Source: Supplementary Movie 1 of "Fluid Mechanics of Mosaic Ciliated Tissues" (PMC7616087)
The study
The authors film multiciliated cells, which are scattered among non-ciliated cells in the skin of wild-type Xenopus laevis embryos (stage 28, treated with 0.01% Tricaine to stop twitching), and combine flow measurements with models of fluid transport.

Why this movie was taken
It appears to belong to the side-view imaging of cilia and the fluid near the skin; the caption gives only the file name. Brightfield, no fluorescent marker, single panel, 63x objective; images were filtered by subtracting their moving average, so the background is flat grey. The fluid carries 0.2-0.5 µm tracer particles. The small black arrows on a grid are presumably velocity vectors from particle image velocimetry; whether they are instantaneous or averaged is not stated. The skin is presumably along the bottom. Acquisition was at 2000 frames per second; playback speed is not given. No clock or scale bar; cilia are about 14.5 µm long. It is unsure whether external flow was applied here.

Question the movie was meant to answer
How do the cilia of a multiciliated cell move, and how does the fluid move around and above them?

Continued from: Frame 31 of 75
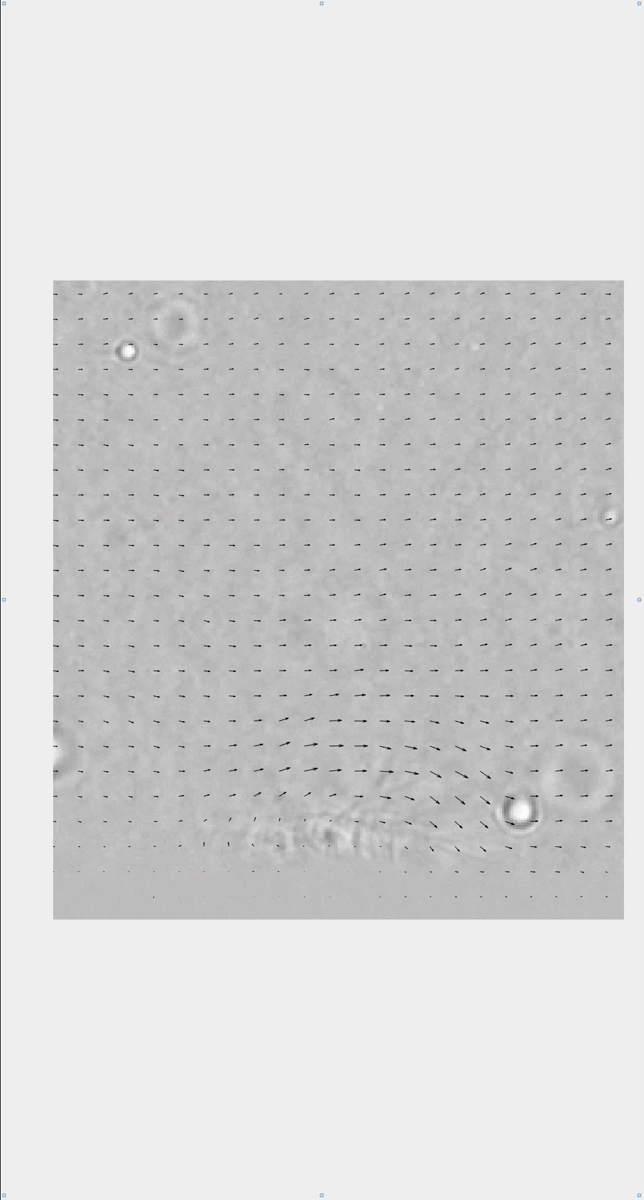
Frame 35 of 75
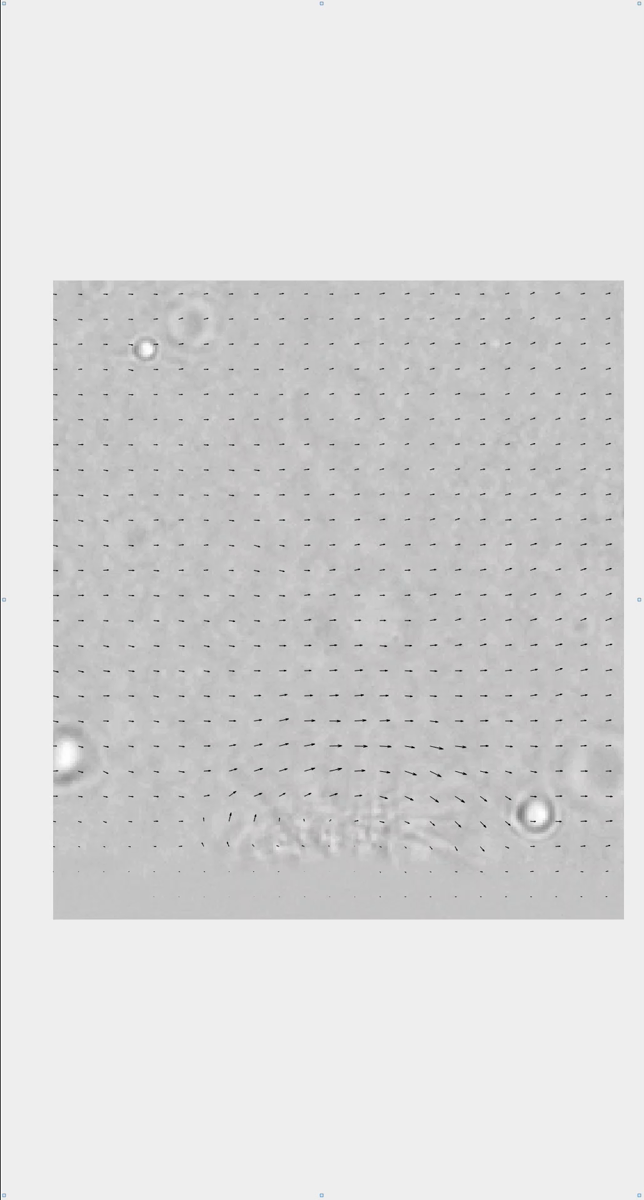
The multiciliated cell begins a new push after the lull. Particles above and beyond the tuft speed up again, as a fan of tall profiles rises over mid-tuft. The cilia then lean downstream, and long shafts lie low past the downstream edge. These are probably cilia extending into, and others finishing, their effective stroke.

At the upstream edge, curved outlines become clearer and continue to creep upstream, so those cilia are still recovering low while others push. The vectors just outside them turn steeply outward, as fluid is drawn up to replace what is driven forward. The very shortest vectors among these profiles lean upstream, as the profiles themselves move, so they may follow cilia and not fluid.

The large body nearly stops sinking and moves almost as far as the particles far above. The blurred ring farther downstream, at about cilia-tip height, travels nearly twice as far. That tempers the last note: the body's lost lead partly reflects its closeness to the no-slip skin and need not mean a broad stream, although the ring's focal depth is unknown.

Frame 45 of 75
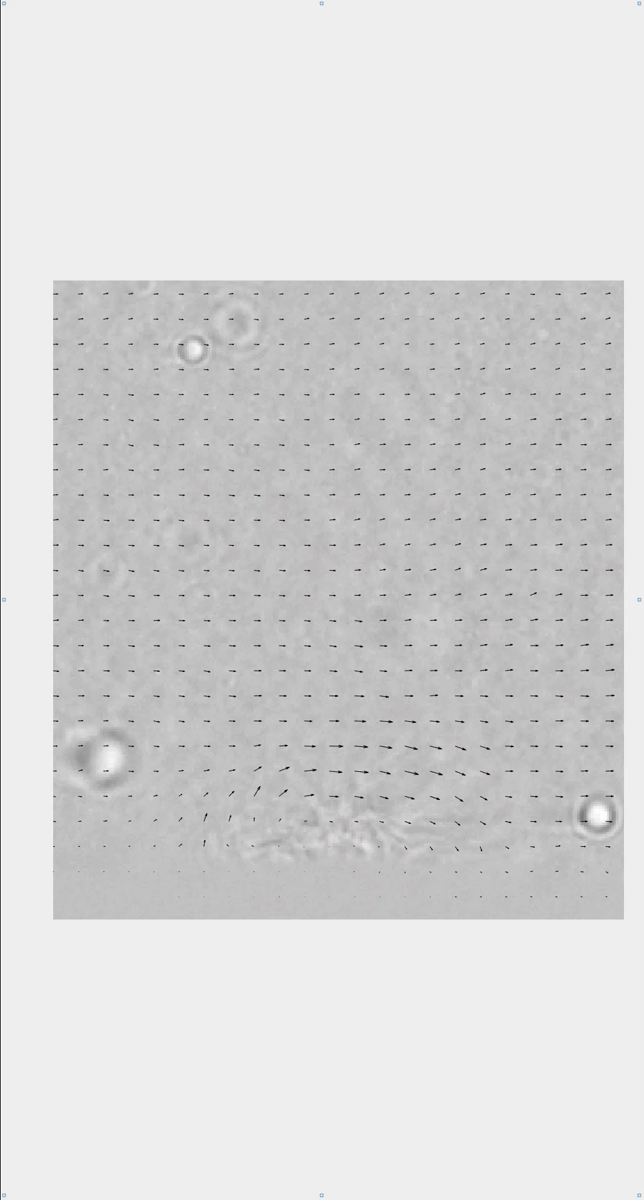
The multiciliated cell drives one clear pulse of flow over this interval. Particles above the tuft speed up together, are fastest soon after the start, and have slowed again by the end. At the peak, tall shafts over the downstream half lean and their tips sweep quickly downstream, probably a group of cilia in its effective stroke. Next to the skin, curved profiles travel steadily upstream for most of the interval, several times more slowly than the tips. They are probably cilia in recovery. The vectors over the upstream half steepen and flatten more than once, but they are out of step with the particles and do not count strokes reliably.

A newly arrived large body upstream, near cilia-tip height, travels slightly less far than particles far above and dips a little, as if drawn toward the intake. The first body, downstream and closer to the skin, has stopped sinking and covers about a third more than those distant particles. Height above the no-slip skin cannot explain this difference, so the tuft, or another ciliated cell farther downstream, probably speeds the near-skin fluid. The body's lost lead was therefore temporary, though a broader stream still seems present.

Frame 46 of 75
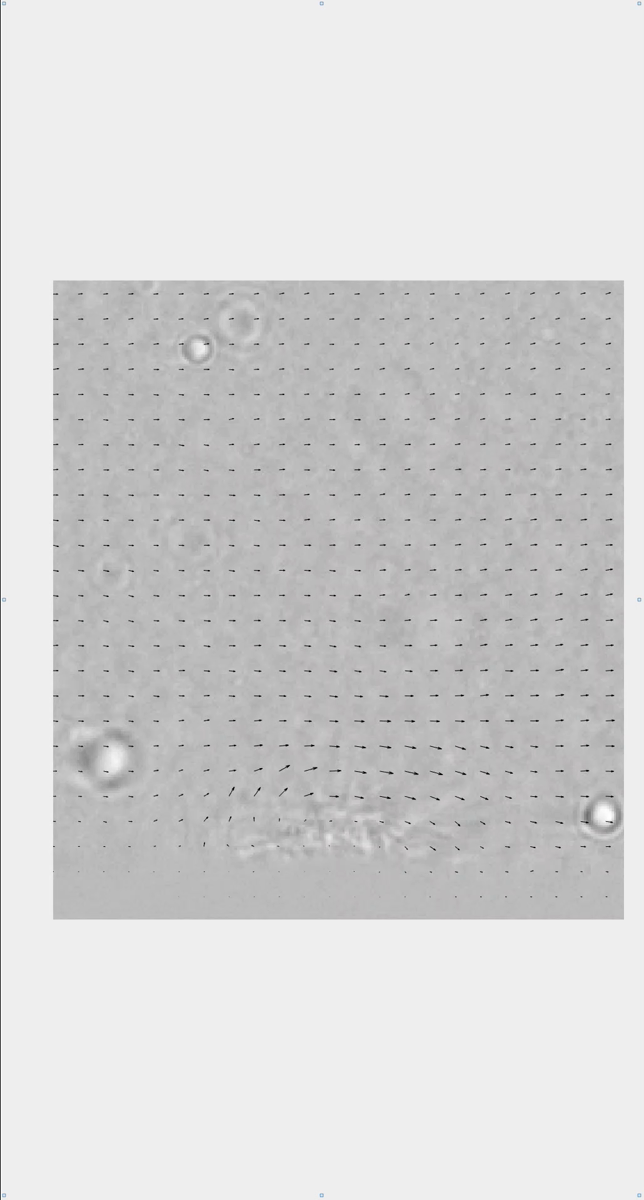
The multiciliated cell is between pushes, and the fluid above it moves at close to its slowest. The long, low shafts past the downstream edge become less distinct, so the cilia that made the last sweep are probably recovering or leaving focus. Curved profiles near the skin at the upstream edge shift a little farther upstream, as low, recovering cilia would.

The longest drawn vectors lie closer to the cilia, and outward flow at the upstream edge weakens closest to the skin but persists higher up. These vectors do not follow the particles' pulse, so this need not mean that a push is advancing.

The particles advance only slightly, those at middle height about as far as those farthest from the skin, and the large upstream body least. One step is too short to separate the tuft's contribution from the shared stream, so the earlier comparison stands.

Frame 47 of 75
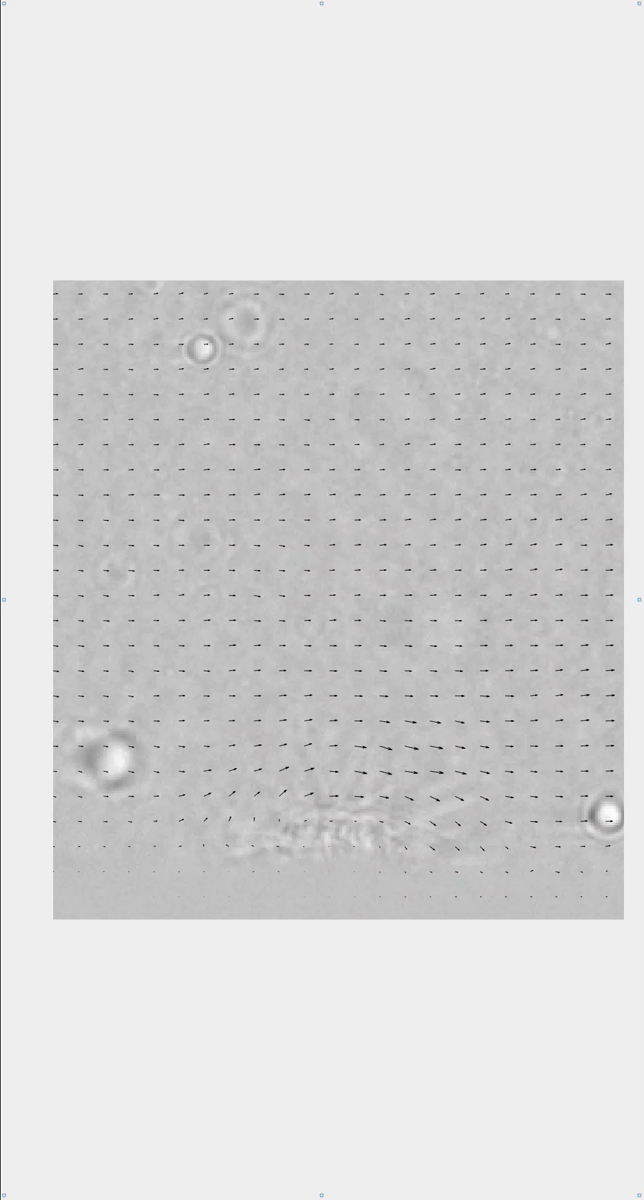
The multiciliated cell remains in the lull between pushes. Faint long profiles fan from mid-tuft to the downstream edge, the farthest tilted strongly downstream, probably cilia that have ended their effective stroke. Particles above and beyond the tuft are moving near their slowest, so this fan is not delivering a strong push.

The drawn vectors lie longest farther along the tuft than before and dip more steeply below. They keep mapping the arch of rising and descending fluid, but they are out of step with the particles and do not show a push advancing.

Closest to the skin at the upstream edge, curved profiles continue to creep upstream, while particles at the same height outside the tuft move slowly downstream. The short vectors among those cilia lean upstream at about the profiles' own speed. Recovery of low-lying cilia is therefore visible as motion of the cilia, but these vectors do not establish that fluid flows back.

The large upstream body and the distant particles advance by similar small amounts, so this step does not separate the tuft's push from the broader stream.

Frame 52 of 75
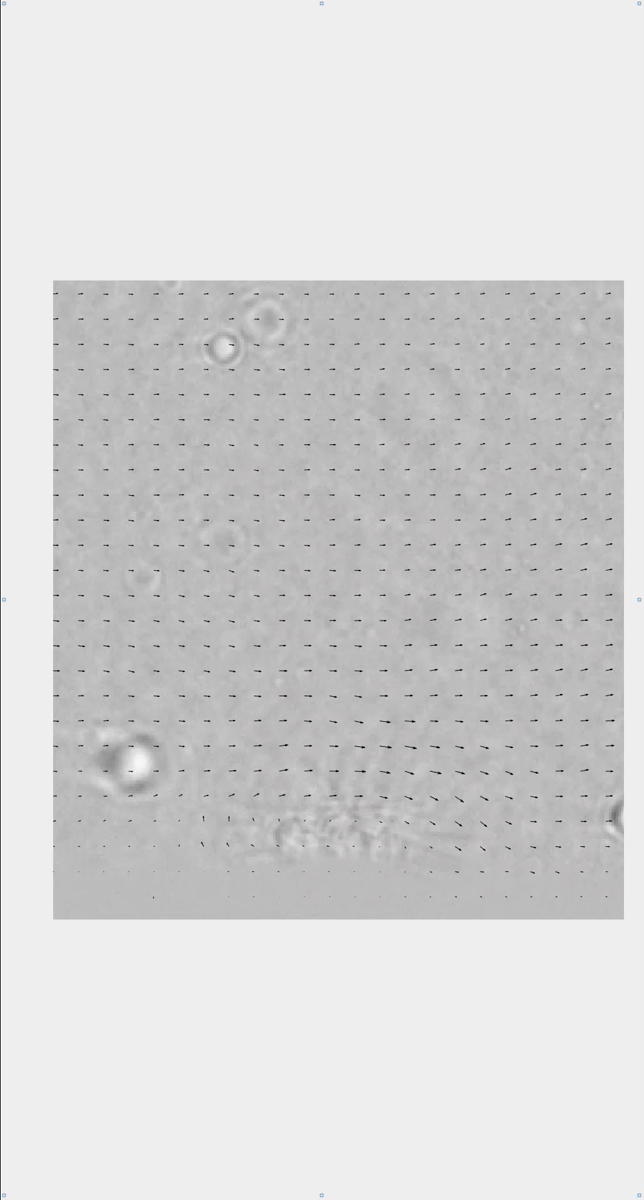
The multiciliated cell starts another push as a group of cilia stands up at mid-tuft. Faint upright shafts fan out above the tuft, and particles above and beyond it speed up, most strongly just downstream at about tip height. The extending cilia are probably entering their effective stroke, where their tips grip faster fluid away from the no-slip skin. Long shafts lie low at the downstream edge, so cilia at other phases remain.

Low, curved profiles past the upstream edge fade, while others nearer the tuft keep creeping upstream. Close to the skin there, vectors turn nearly perpendicular, and several lean upstream. Their speed matches that of the creeping profiles, so the flow analysis is probably following recovering cilia. A little backflow of fluid cannot be excluded.

The drawn vectors over mid-tuft do not lengthen with the particles, and still seem out of step with the flow.

The large upstream body now keeps pace with particles far above instead of lagging, perhaps because it shares in the new push or is nearing the intake. The distant particles' continuing drift still suggests a broader stream.

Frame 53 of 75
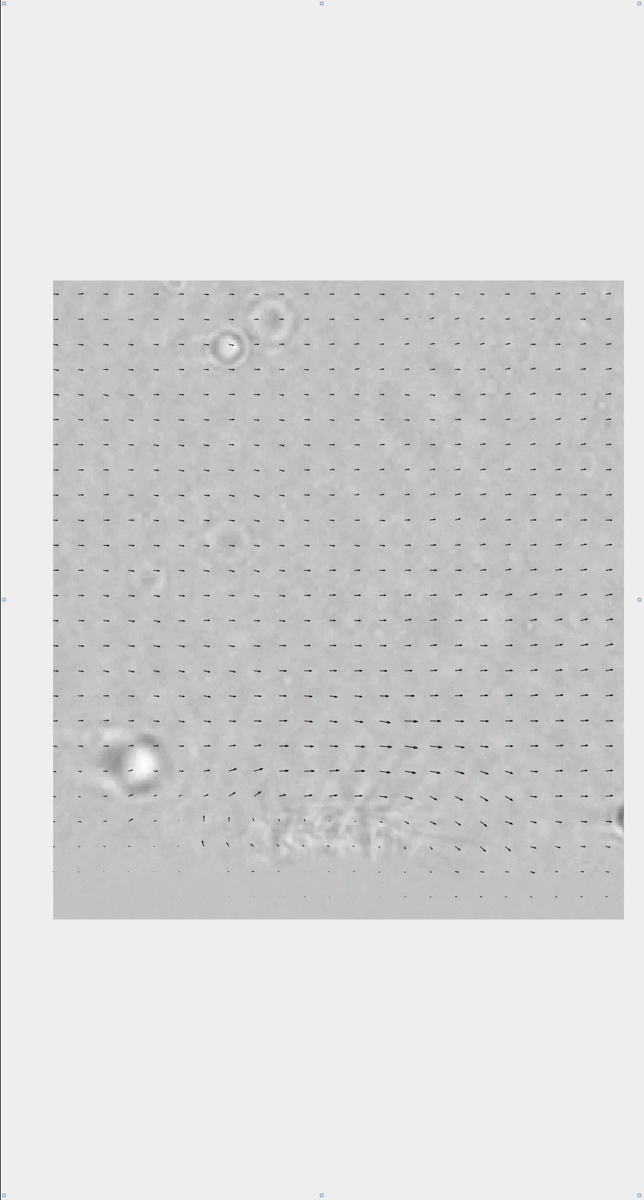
The multiciliated cell now has cilia pushing over mid-tuft while others recover at its upstream edge. Faint upright and fanned shafts remain over mid-tuft, and particles at and above their tips continue to gain speed slightly. This fits extended cilia gripping fluid higher up before they lean over.

At the upstream edge, curved profiles sit farther back along the skin, and the vectors just above rise longer and steeper, as fluid drawn in to feed the downstream push would. Closest to the skin, several neighbouring vectors still lean upstream. Their agreement across both frames makes isolated tracking error less likely, but they move as the curved profiles do, while fluid at the same height just outside the tuft moves downstream. They therefore probably report the cilia of the recovery stroke and not a backflow of fluid.

The upstream body and distant particles advance by similar small amounts, so the evidence for a broader stream is unchanged.

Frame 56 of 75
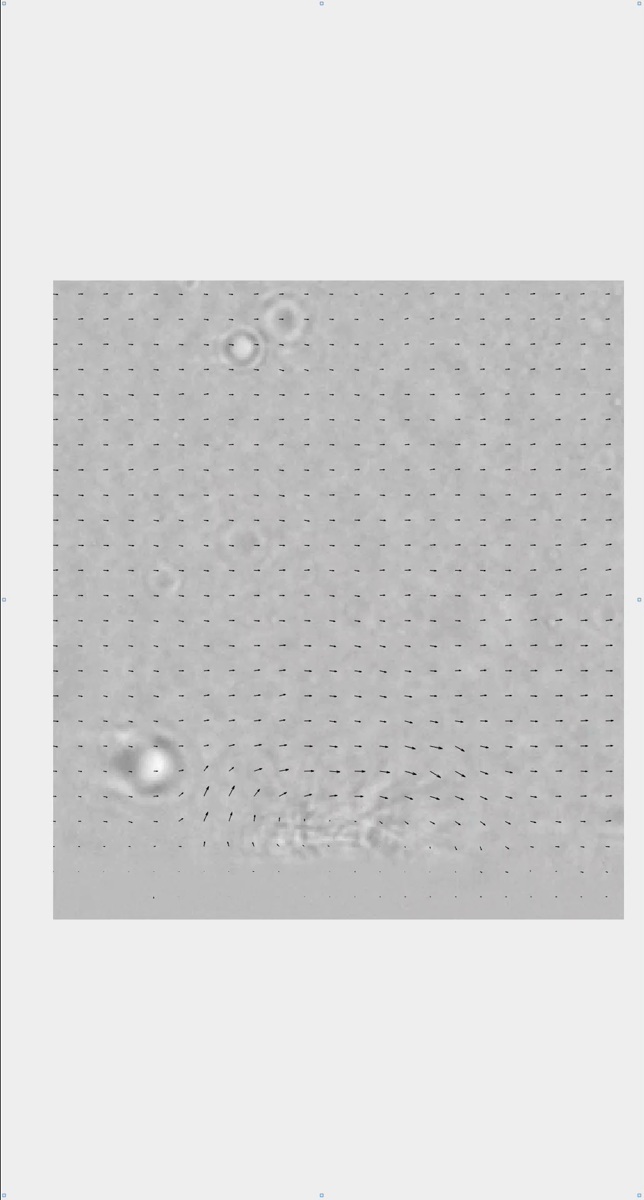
The multiciliated cell reaches the strongest part of its push. Over the downstream half, tall shafts lean further downstream, their tips sweeping quickly along, and particles above and beyond the tuft move at their fastest for this cycle. This close match in time is good evidence that the leaning shafts are cilia in their effective stroke.

At the upstream edge, vectors near the skin first stand nearly perpendicular, then lengthen over successive layers and tilt downstream. The strongest rise lies just outside the clearly visible tuft, which favours real fluid being drawn outward to feed the push. The shortest vectors, among the cilia themselves, still lean upstream with the low profiles that creep that way, so recovery goes on beneath the push.

The drawn vectors over mid-tuft shorten as the particles reach their fastest, so their lengths remain out of step with the flow.

The large upstream body has not yet reached this intake. It drifts about as far as the particles high above, and less far than those at middle height. Flow may therefore be fastest between the skin and the far fluid.

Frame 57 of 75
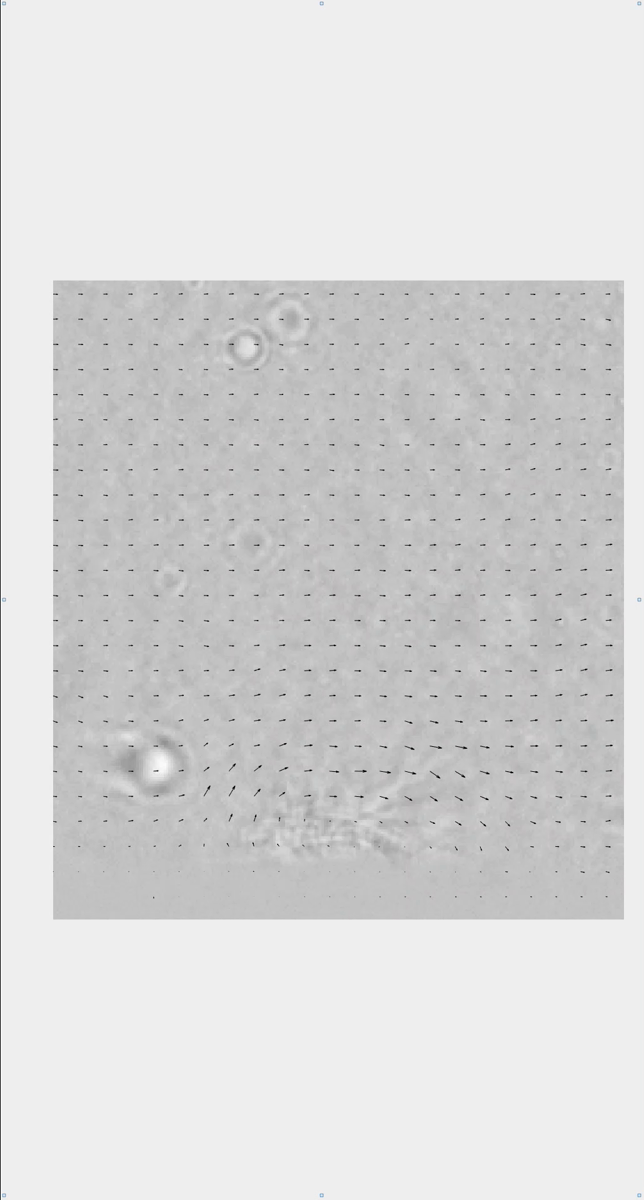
The multiciliated cell is just past the peak of its push. At the downstream edge, a long curved shaft or bundle becomes clearer and leans strongly over, supporting a late effective stroke, and the fluid above it dips toward the skin. Particles above the tuft are still moving fast.

At the upstream edge, the nearly perpendicular vectors closest to the skin shrink, while those at about cilia-tip height stay long and tilt more downstream, so fluid is still drawn up and over the tuft. Curved profiles next to the skin reach a little farther back, so some cilia are still recovering low as others finish their sweep. The slight upstream lean of the shortest vectors persists and probably follows these profiles.

Particles at middle height appear to travel farther than both the large upstream body and the highest rings. That supports fastest flow between the skin and the far fluid, as ciliary driving would give, but one step and unknown focal depths make it tentative.

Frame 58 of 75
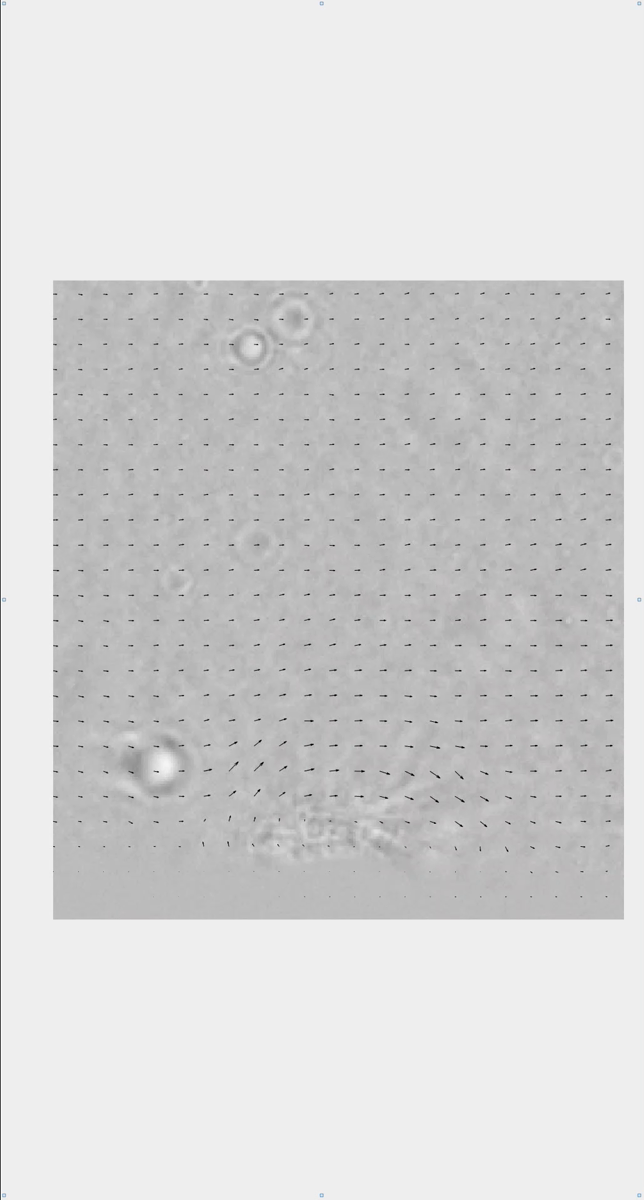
The multiciliated cell's push begins to fade as its leaning cilia go further over. At the downstream edge, the long leaning streak now lies lower, with a fainter, more upright curve behind it, probably cilia at successive stages of the same stroke. Downward flow beyond them strengthens close to the skin, as expected late in the effective stroke, while particles beyond the tuft start to slow slightly.

Intake vectors at the upstream edge swing from steeply outward to roughly diagonal and reach farther from the skin. That could suggest cilia beginning a new swing there, but the curved profiles next to the skin still creep upstream, as in recovery, and the particles give no sign of a new push. The very short vectors closest to the skin still lean upstream with those profiles.

Around the large upstream body, vectors now dip slightly, perhaps as fluid is drawn toward the intake. Particles at middle height again travel farther than the highest rings and this body, which modestly strengthens the hint of fastest flow at intermediate height.

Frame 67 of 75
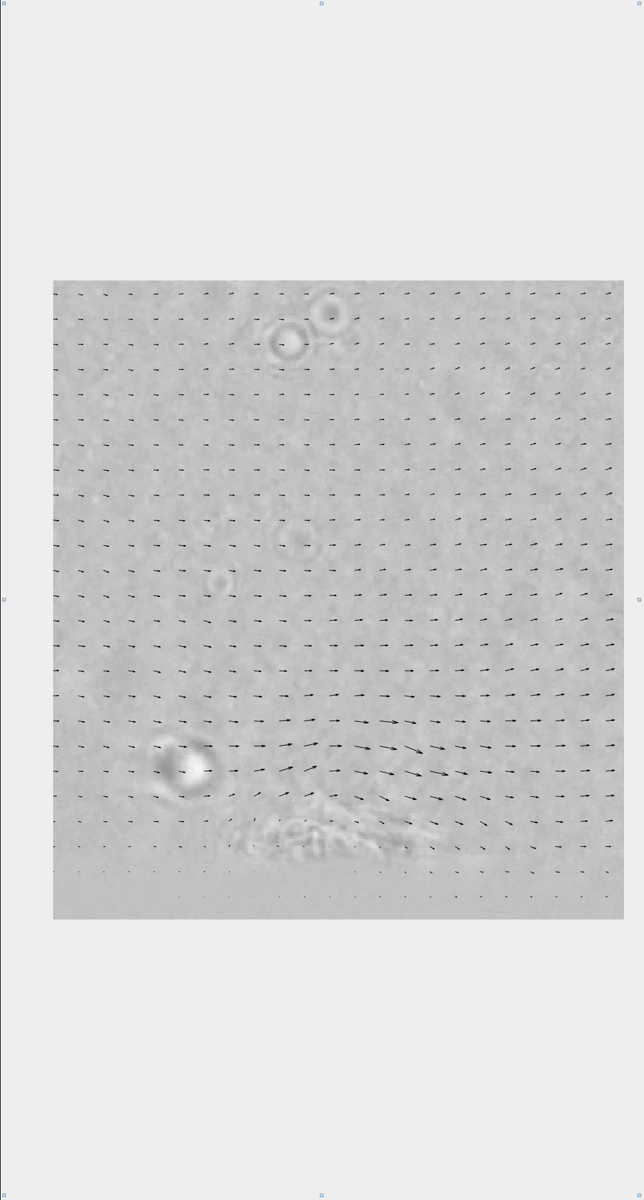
The multiciliated cell goes through a lull and only starts to recover its push at the end. The leaning shafts at the downstream edge sink low and fade as their effective stroke ends. Particles just above the tuft slow by about a quarter and those farther out by less, then begin to gain speed again. Next to the skin, curved profiles creep upstream throughout, probably recovering cilia, and by the end new shafts lie inclined over the downstream half.

The drawn vectors do the opposite. They rise steeply at the upstream edge, then lengthen across mid-tuft and dip downstream, as if a strong push were passing, while the particles are at their slowest. They seem to be about half a cycle out of step with the fluid.

Over this longer interval, particles at middle height travel slightly farther than the highest rings and over a quarter farther than the large upstream body. This strengthens the idea that flow is fastest at intermediate height, though focal depths remain unknown.

Farther from the skin the tilt reverses: fluid dips upstream and rises downstream, opposite to the arch beside the cilia. In theory, a force parallel to a no-slip wall draws distant fluid inward behind it and sends it outward ahead, so this probably shows the tuft's reach, added to any broader stream.

